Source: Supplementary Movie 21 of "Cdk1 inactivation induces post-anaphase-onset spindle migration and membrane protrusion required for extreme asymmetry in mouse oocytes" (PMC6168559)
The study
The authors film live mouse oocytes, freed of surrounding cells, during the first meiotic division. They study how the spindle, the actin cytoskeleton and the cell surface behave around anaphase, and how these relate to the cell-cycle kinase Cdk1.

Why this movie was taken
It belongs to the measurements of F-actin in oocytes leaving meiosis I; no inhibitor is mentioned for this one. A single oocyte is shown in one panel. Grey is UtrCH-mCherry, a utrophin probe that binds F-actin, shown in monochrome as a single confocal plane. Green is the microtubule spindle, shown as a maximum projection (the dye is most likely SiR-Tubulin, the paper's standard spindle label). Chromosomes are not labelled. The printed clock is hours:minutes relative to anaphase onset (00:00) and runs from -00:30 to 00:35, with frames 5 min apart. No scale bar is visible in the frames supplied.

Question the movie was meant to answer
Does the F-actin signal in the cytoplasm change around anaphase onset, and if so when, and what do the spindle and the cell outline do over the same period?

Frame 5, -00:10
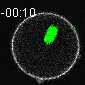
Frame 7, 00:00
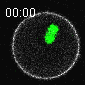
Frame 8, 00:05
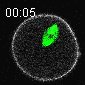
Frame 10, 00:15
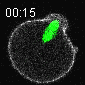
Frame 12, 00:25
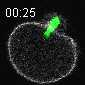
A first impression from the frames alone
Much of the spindle's outward movement occurs after anaphase onset, in a fast phase coinciding with high cytoplasmic F-actin. Seen: the spindle creeps only slightly before 00:00 and begins anaphase well inside the cell. At 00:05 it elongates at both ends without net advance. Its middle then advances about 12% of the cell diameter by 00:15, mostly in the last 5 min, and it straddles the polar-body neck at 00:20. Both poles move outward, so this is translocation rather than elongation. Established: migration is often described as a metaphase process driven by actin. Inference: a second, anaphase-specific transport step may complete positioning, powered by cytoplasmic actin assembly, cortical contraction with cytoplasmic flow, or both.

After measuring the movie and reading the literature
Egg's spindle surges outward after anaphase begins
In this one mouse egg the chromosome-separating spindle creeps outward slowly, lengthens in place as anaphase starts, and then moves quickly into the forming polar body while internal actin is high; post-anaphase migration of this kind is the published main result of the paper the movie comes from.

A mouse egg must place its spindle far off-centre to cast off a tiny polar body. The first reader saw the spindle move outward in a fast step after anaphase began, while cytoplasmic actin was high, and suggested a second, anaphase-specific transport step.

No causal test can be made from this clip, which shows one untreated oocyte and starts only 30 min before onset. The share of the whole journey made after onset is therefore untested, and mechanism rests on the paper's inhibitors.

What is seen: relative to the cell body the spindle centre moves 3.6% of cell diameter in the 30 min before onset, lengthens by 22% at 00:05 without advancing, and moves 13.4% by 00:15, mostly in the last 5 min. By the authors' metric, distance from the posterior cortex, the advance is about 9%. Length is steady after 00:05, so this is not elongation. Background-subtracted utrophin signal rises 67% to 00:10, and the jump falls on its plateau. In image coordinates much of the advance is the body receding, or drift, which this clip cannot separate.

Other movies: a net advance after onset occurs in 3 of 3 that could be measured (6, 24, 25). Movie 3 shows it by eye, but its tracking failed and its early values went the other way. Speeding up is clear in 2 of 3 and marginal in Movie 6. The cytochalasin D spindle lengthens but does not advance (1 of 1, noisy cortex).

The claim is the paper's own. Title, abstract, Fig. 1 and Fig. 4 report post-anaphase-onset migration of 12.1 +/- 1.9% of diameter coinciding with a cytoplasmic F-actin spike, and this movie's legend says so. Cytochalasin blocked migration in 29 of 29 oocytes; it persisted in 5 of 15 with SMI-FH2 and 30 of 35 with CK666. Many spindles also migrated under ML-7 or Y-27632, against a myosin requirement.

The fast phase was quantified by the same laboratory in 2020: an 8-fold rise in speed for about 10 min, with less movement in the first 5 min than the second. Against a general pause, control means in Fig. 7c of the source climb almost steadily. The figure panel labelled 00:10 also matches the movie's 00:15 frame by eye, so onset may be 5 min uncertain.

The observation is real in this oocyte and the inference is supported by published experiments, but it is the central known result. Nothing in it is left as new.

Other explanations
(1) Elongation alone: against, length is steady (22.5-24.2 px) from 00:05 to 00:20 while the midpoint gains 8 px from the posterior cortex; cytochalasin elongates without advance in 1 of 1 movie. Likelihood 0.03.
(2) Drift, rotation or tilt: relative distances remove drift. Tilt cannot be tested in this projection; the 22% rise in length matches the paper's mean of about 29 to 36 um (Fig. 1b), so a large tilt change is unlikely. Likelihood 0.05 as main cause.
(3) Shape change or contraction: the body recedes and flattens, and the circle centre overstates the advance (13% against 9%). A partial contribution is very likely; the paper reports a 5.3 um loss of antero-posterior diameter. As main driver 0.2: the paper saw 17 of 27 ML-7 and 43 of 64 Y-27632 spindles migrate after anaphase, against a myosin requirement, although 10 of 27 and 21 of 64 did not.
(4) Passive continuation of metaphase migration: against in the main movie (0.07 to 0.41 px/min); Movie 6 alone (0.27 to 0.32) would fit it. The paper's metaphase spindles stay at the cortex for hours without protrusion. Likelihood 0.04.
(5) Clock error: lengthening first shows at 00:05, and Fig. 4b's 00:10 panel matches the movie's 00:15 frame by eye. This could shorten the pause by 5 min; it does not remove the jump.

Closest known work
PMC6168559 (source, opened): same movie, same claim, similar magnitude, and inhibitor tests close to those the reader proposed. PMC7341875 (same laboratory, 2020, opened by passages): 3D tracking shows speed rising about 8-fold for about 10 min shortly after onset, and 'markedly less' distance in the first 5 min than in the second; the same slow-then-fast pattern, on more oocytes and tied to Nampt. PMC3690527 (Cdc42 and protrusion) and PMC3179692 (chromosome-induced polar body extrusion) were seen as search abstracts only, not opened. Left as new: nothing in the main finding.

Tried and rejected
Results that went against the reading: Movie 6 barely speeds up after onset; Fig. 7c group means show no pause, so the pause is not claimed as general in this paper. Movie 3 tracking: midpoint-to-posterior fell from 53.6 px at -5 min to 47.6 at 0 and 50.4 at 5 min, and from 10 min the cortex rays scattered by 5-8 px, so this movie is not counted as a measured repeat. Failed or discarded: the first cytochalasin tracking (redone), Movie 25 at 0 min, Movie 6 from 25 min. Bright neighbours in Movies 6 and 24 stay within about 1 px, so those fields did not drift much. Elongation and drift were rejected as full explanations.

